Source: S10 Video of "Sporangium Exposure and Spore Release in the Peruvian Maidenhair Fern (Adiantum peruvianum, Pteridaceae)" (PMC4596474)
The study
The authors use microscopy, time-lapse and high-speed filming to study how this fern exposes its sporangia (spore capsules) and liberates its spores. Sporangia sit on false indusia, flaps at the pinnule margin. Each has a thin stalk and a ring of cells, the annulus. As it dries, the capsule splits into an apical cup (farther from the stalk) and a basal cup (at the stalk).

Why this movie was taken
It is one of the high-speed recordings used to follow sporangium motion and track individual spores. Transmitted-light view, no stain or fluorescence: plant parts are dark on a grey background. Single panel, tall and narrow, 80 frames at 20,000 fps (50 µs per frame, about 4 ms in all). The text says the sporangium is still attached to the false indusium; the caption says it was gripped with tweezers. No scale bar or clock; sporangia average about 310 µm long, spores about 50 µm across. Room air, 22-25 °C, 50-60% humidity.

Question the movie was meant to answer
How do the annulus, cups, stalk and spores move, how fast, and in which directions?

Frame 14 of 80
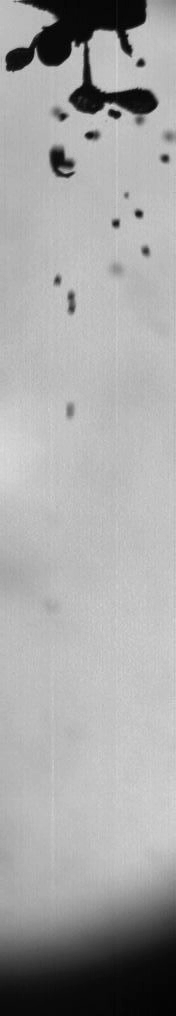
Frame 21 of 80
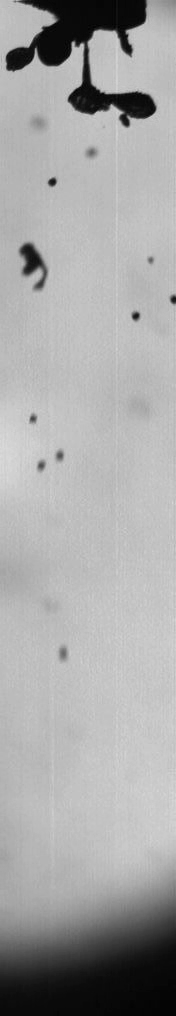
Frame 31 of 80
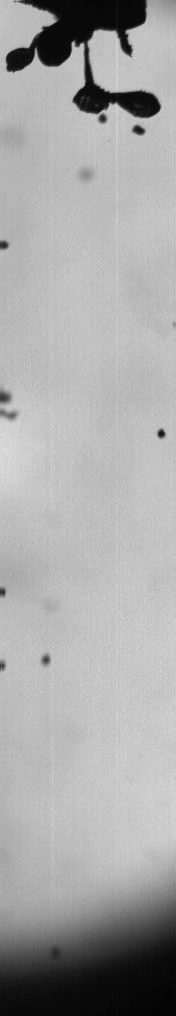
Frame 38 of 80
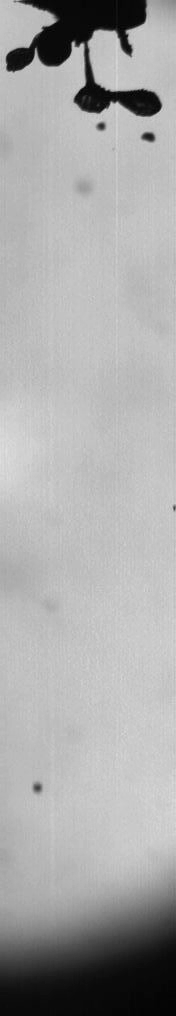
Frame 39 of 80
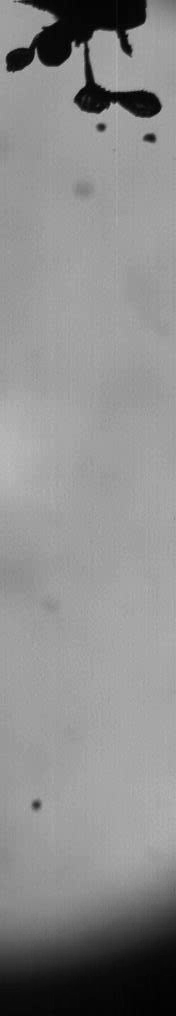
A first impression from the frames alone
A tiny speck speeds up and curves with nothing touching it, tracing air moved by the shot or the ringing capsule. Frames: a speck much smaller than a spore is near the neck by about frame 14. It seems to shift slightly toward the stalk side, then turns and moves outward and to the lobe side. By my rough reading its outward speed about doubles between frames 14-19 and 21-32, then falls to about half by frames 61-80. Established: in still air drag stops so small a body quickly and cannot speed it up. Inference: it follows a local flow of order 0.1 m/s, perhaps the wake of the spore burst, or a jet or vortex from the ringing capsule. The notes used only its later steady motion. Such a flow could carry slow spores away from the parent.

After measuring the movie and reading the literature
Fern's spore shot probably leaves air moving
After a fern capsule flings its spores, five dust-sized specks in three films went on drifting with nothing visibly touching them, and one of the five sped up, so the shot has probably set the nearby air moving at about 0.1 metre per second for a few thousandths of a second.

The tests that would settle the cause could not be run: no specks are seen in the air before firing, and no empty capsule was filmed. Also, only one of five specks speeds up outward. The claim is therefore narrow: after the shot, small specks are probably carried by moving air, and the shot is the likeliest source.

A fern sporangium is a catapult. Its annulus snaps, throws spores at metres per second and leaves the capsule swinging. In S10 one tiny speck can be followed in frames 14-80. It moves toward the stalk side, stops, turns toward the lobe side, and its outward speed rises from 0.70±0.07 to 1.39±0.02 px per frame, then falls to 0.59±0.01. A second estimator agrees, and the leaf edge stays within 0.26 px. Without the crowded frames 14-16 the rise is only 1.3-1.5-fold, though still about three standard errors. At about 5.7 µm per pixel, peak outward speed is about 0.16 m/s.

Size makes this point to air. Fast spores in the same movie have drag times of 62-77 frames. The speck's darkness suggests a grain about one seventh of a spore's width, so it should forget its launch in one to five frames; it travels for 67. S6 shows such a stop directly: a speck's outward steps fall 20, 12, 7, 1, 0, and it then glides sideways, slowing, to the end of the film. In S9, three specks drift for milliseconds, moving differently from one another in the same frames. So 5 of 5 specks in 3 sporangia keep drifting, 4 of 5 turn sideways, and 1 of 5 accelerates outward. S11 and S12 could not test this.

The driver is not shown. Spores, the spore clump and the capsule could all drag air. A shared rhythm with the ringing capsule was marginal and unstable, and drift outlasts strong ringing. A room draught does not easily explain the early changes or the differing velocities, but late speeds in S9 level off and two specks settle to the same sideways speed, so a draught may contribute. Electric forces on charged specks were not tested. A vortex is not shown.

The source paper, in the text read and Figs 7 and 8, reports bouncing, spores and drag but no specks or shot-driven air. The nearest opened paper is a review citing moss vortex rings. What remains new is modest: a fern case of discharge that seems to move the air beside it. At 0.1 m/s for a few milliseconds the air moves a fraction of a millimetre; any help to spores is conjecture.

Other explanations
Rivals may act together, so the figures do not sum to one.
1. Ringing capsule as main driver, about 15%. FOR: the speck's first speed-up coincides with an outward swing of the basal cup. AGAINST: shared rhythm is marginal and unstable (p 0.007 to 0.8 over axis, estimator and window, uncorrected); drift outlasts strong ringing.
2. Room or lamp-heated draught as sole cause, about 15%. FOR: late plateaus; the authors blame thermal air movement in a separate test; air before firing unseen. AGAINST: rapid change in S10, different simultaneous velocities in S9, slowing after the shot. A draught adding to the late drift is quite possible.
3. Electrostatic force on charged specks, about 10%. FOR: could move such small grains; not tested. AGAINST: 5 of 5 specks show a smooth lasting drift.
4. Coasting, gravity or view angle, below 2%. Coasting cannot speed up; settling is a few mm/s (established); camera shift at most 0.26 px.
5. Two particles joined into one track, about 5%. FOR: the doubling leans on crowded frames 14-16. AGAINST: step of only 0.4 px at the turn; a rise of 1.3-1.5-fold remains without them.

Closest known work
Nearest opened: PMC9039801 (passages), a review citing Sphagnum spores dispersed by vortex rings (Whitaker & Edwards 2010, original not opened) and fern catapult studies (Noblin 2012, Llorens 2016, not opened). Same: explosive spore discharge moving air. Differs: a fern catapult; the passages read give only capsule and spore mechanics for ferns. What is left as new: specks indicating lasting air motion beside a fern sporangium.
PMC4596474 (opened): the same movies, no air tracing.
Roper et al. 2010, fungal cooperative wind: memory only; my guessed id was unavailable, as was the guessed id for Llorens.
Searches found no fern report of this, but reach only open titles and abstracts.

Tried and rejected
- Shared rhythm of speck and capsule: marginal, estimator-dependent; not claimed.
- "Doubling" as a general rule: 1 of 5 specks, and 1.3-1.5-fold without frames 14-16.
- S9 automatic tracks 2 and 3 are one speck, counted once. Automatic S6 tracks lie on the cup edges, discarded.
- S6 position at frame 3 in a check is noise; the speck is first found at frame 4.
- S11 speck search: false hits before firing, one short candidate that may be a spore.
- Slow spores as tracers: drag times too uncertain. One slow spore's track gives a 135-frame drag time if air were still, longer than the 62-77 of fast spores, which fits moving air but also lower drag at low speed; two blobs that seem to accelerate may be touching or out of focus.

